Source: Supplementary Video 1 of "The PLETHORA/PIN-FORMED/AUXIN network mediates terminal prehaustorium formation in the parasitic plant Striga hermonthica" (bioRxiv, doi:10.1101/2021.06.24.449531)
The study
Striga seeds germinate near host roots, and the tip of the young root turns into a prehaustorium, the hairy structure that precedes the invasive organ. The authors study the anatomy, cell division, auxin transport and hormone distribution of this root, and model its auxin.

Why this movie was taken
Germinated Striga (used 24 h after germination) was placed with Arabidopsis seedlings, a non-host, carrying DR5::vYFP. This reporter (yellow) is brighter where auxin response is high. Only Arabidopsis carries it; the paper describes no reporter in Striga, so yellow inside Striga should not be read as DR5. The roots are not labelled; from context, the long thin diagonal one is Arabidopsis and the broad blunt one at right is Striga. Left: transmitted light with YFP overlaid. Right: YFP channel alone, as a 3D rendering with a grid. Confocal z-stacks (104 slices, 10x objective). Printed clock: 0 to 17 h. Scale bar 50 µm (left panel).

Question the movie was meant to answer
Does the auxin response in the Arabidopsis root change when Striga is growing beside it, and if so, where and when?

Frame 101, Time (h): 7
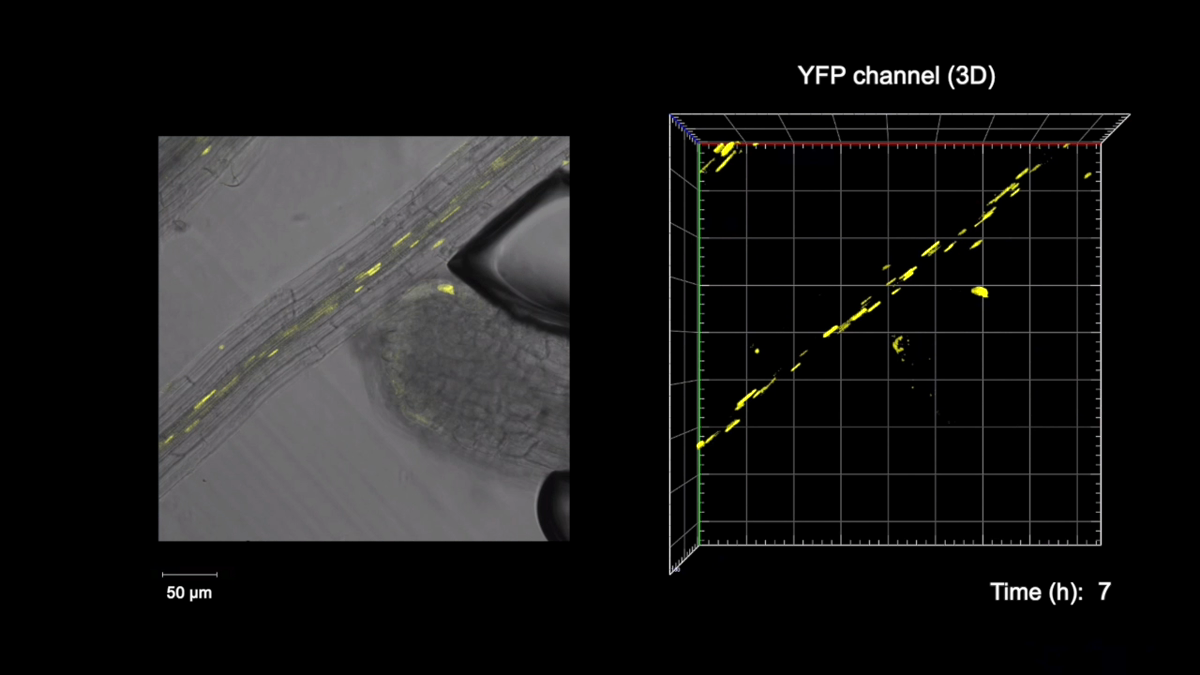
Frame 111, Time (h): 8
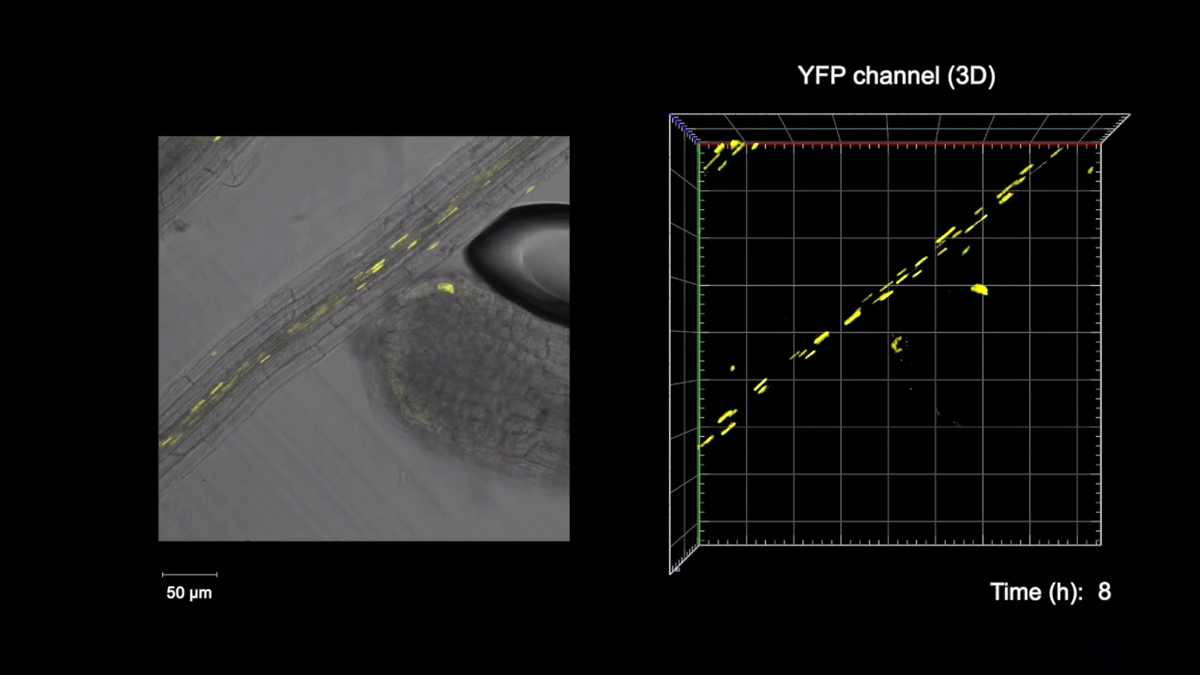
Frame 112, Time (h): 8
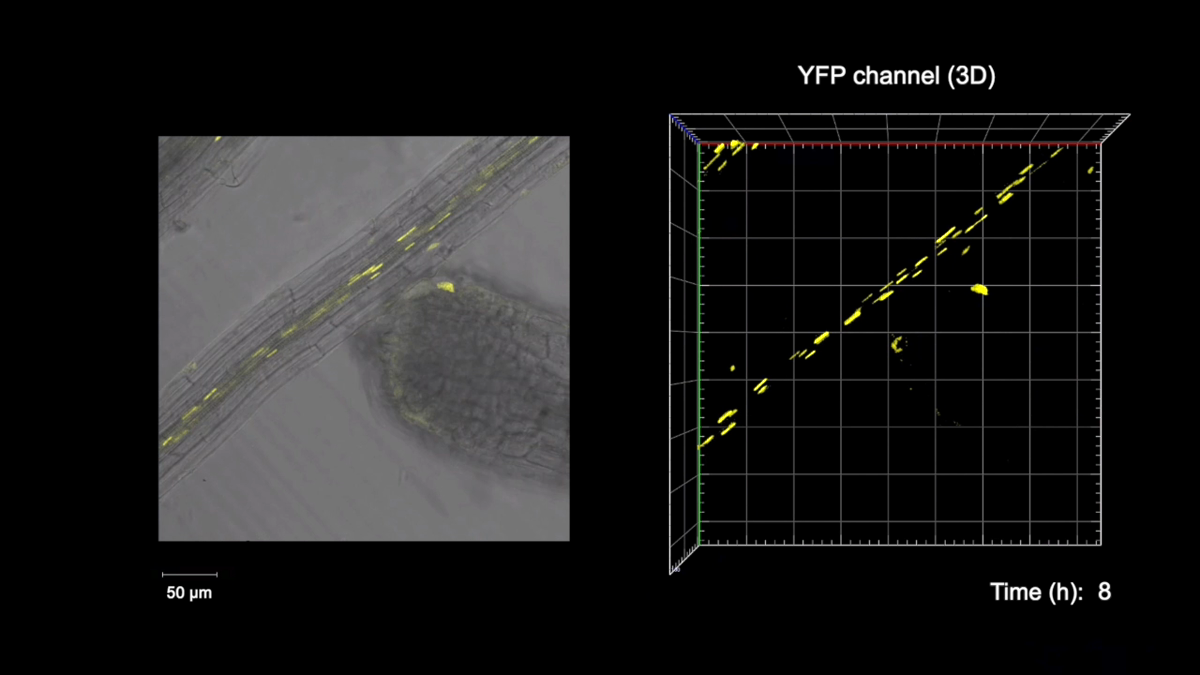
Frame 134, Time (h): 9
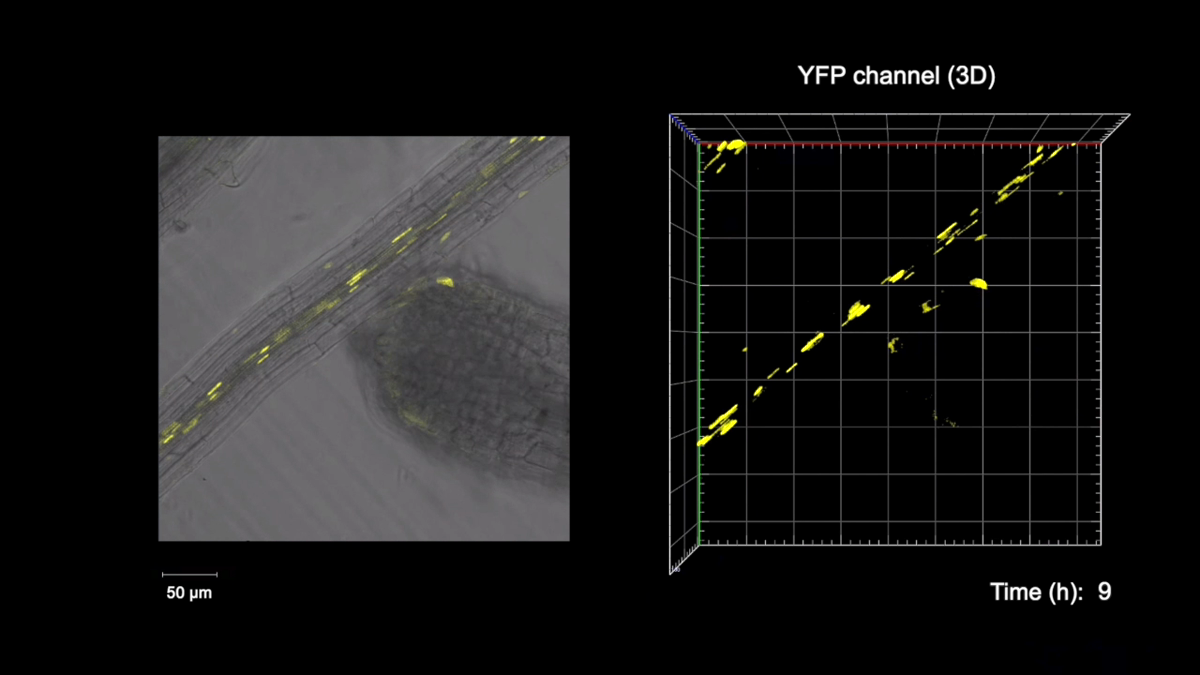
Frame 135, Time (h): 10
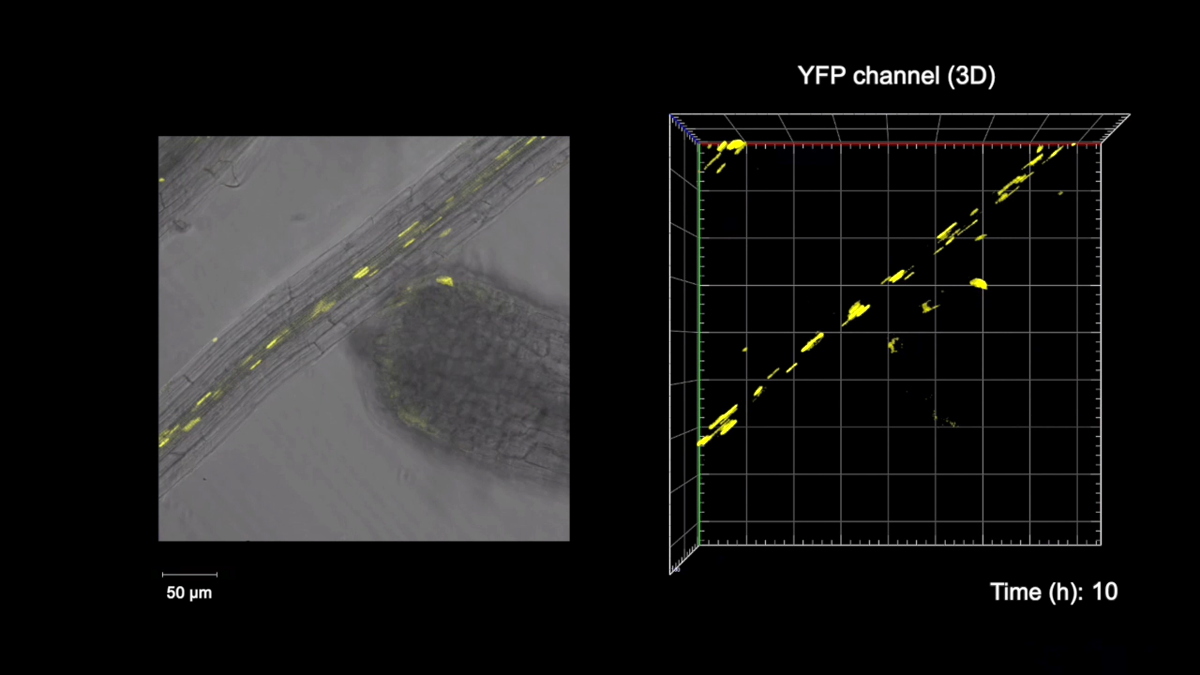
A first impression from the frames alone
Striga's tip swells for hours beside a non-host, more toward its neighbour, without clear haustorial hairs. Seen: from 8 to 17 h the apex advances about 30 µm, the flank nearer Arabidopsis moves out about 33 µm and the far flank about 20 µm, while the rear moves much less. A small nub on the apex keeps its shape as the tissue behind it broadens. Known: haustorium-inducing factors normally cause swelling together with hairs. Inference: radial expansion may have been triggered without visible hair outgrowth, and may be biased toward the neighbour. Non-host exudates, mechanical contact or confinement could cause it. Hairs out of the focal plane, or tilting of the tip, remain alternatives.

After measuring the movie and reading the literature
Parasite root tip swells against a non-host root
In the one root filmed, the tip of the parasitic Striga swells for hours while touching an Arabidopsis root, which is most likely the known start of its invasive organ; a lean toward the neighbour and a lack of hairs are not established.

The decisive controls are missing: no movie shows Striga alone, beside an inert object, or with its neighbour on the other side. What follows on swelling concerns one tip.

Seen: a Striga tip touching an Arabidopsis root swells. Between frames 112 and 239 the apical nub advanced 29 µm while the rear centre moved about 3 µm. A fit to 135 overlapping tissue tracks gives a 1.5-fold rise in projected area, 1.85-fold in the tip third and 1.4-fold behind. Widening exceeds lengthening, 1.39 against 1.29 at the tip. Still tissue elsewhere gives 1.02 by the same method, so the root's own tissue expands.

Expansion began before the reader's window. It was already 1.26-fold at frames 38-93, before an air-water boundary crossed the root. This argues against wetting as the trigger, although focus was changing and that interval has no static control.

The lean toward the neighbour is not established. Near-side outlines moved further at three of four usable stations, and the near-side tissue slope was steeper. Against this, fractional widening was larger on the near side at none of the four, and edge tracks were larger there at only two of six stations, with near-edge tracks sparse at the contact. Pushing, rotation, axis placement or overlap could explain any remainder.

A lack of hairs is not established either. No long hairs appear in the plane, but rounded surface bulges occur at frames 54-98 and blurred layers surround the tip later.

Neither other movie clearly repeats the radial swelling. The touching tip in Video 2 mainly elongates, on a rough fit. The tip in Video 3, not touching, is hairy and its tissue expands about 1.25-fold, direction undetermined.

Inferred: this is early prehaustorium formation. Arabidopsis extract gave prehaustoria in 86 of 145 seedlings, against 11 of 109 in water, with swollen tips. The authors describe Video 1 as a prehaustorium beginning to form, and Figure 6O-Q' appears to show this root enlarged. Its panels run to 31 h where the movie clock stops at 17, so hourly rates are unsafe. The paper also reports no change in growth dynamics between treatments, and some seedlings differentiate in water, so the trigger remains untested here.

The nearest opened paper is PMC6438919, which filmed Striga tips swelling with hairs about 7 h after a chemical inducer. What is left as new is one strain measurement beside a touching non-host, of low interest until repeated.

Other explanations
For the swelling: (1) water uptake as the air pocket closes, about 7%. For: the boundary passes just before the reader's window. Against: x1.26 before it, x1.17 and x1.27 after, although the early figure lacks a static control. (2) Focus drift or tilt as main cause, about 5%. Against: textures stretch with good correlation, static control x1.02; a small contribution is possible. (3) Growth not leading to a prehaustorium, about 8%.
Separately, for the reader's two extra claims: (4) true growth bias toward the neighbour, about 10%. For: absolute outlines at 3 of 4 stations and a higher near slope. Against: fractional widening larger on the near side at 0 of 4, edge tracks at 2 of 6, one root, no swapped side. (5) Any residual asymmetry from contact mechanics, rotation (tip third about 6°), axis placement or overlap with Arabidopsis: more likely than (4), untested. (6) Swelling truly uncoupled from hairs, about 10%; needs full-depth membrane imaging.

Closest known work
Nearest: PMC6438919 (opened, passages): Striga hermonthica time-lapse with DMBQ, tip swelling and hairs by about 7 h. Same: species, live swelling. Differs: chemical inducer, no neighbour, hairs seen. Left as new: only a strain measurement beside a touching non-host root, n = 1.
PMC9767415 (opened, passages): Arabidopsis exudate induces prehaustoria; inducers give swollen, hairy tips. Differs: endpoint scoring.
PMC6726735 (opened, passages): review; cell expansion, division and hairs in hemiparasites.
PMC10752351 (opened, passages): review of terminal haustoria; no flank bias in passages read.
PMC6078332 (not opened, abstract opening only): live cell lineage in Phtheirospermum lateral haustoria; other species and organ.

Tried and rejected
Right-panel yellow blobs as a depth-independent check: too few stable blobs under my mask. One tracking batch returned nothing, replaced by a check. Arabidopsis box as static control: x0.95 with residual 10 px, rejected because repeated cells alias; replaced by upper-left tissue. Background scratches: unstable. Video 3 whole-length fit (x1.53, residual 10 px) and Video 2 second half (x1.79, residual 10 px): not used. Outline station at 100 px: near 16.1, far 2.7 µm, but the threshold jumped between frames, not used. Five searches found no report of flank bias in terminal haustoria; they match titles and abstracts only.

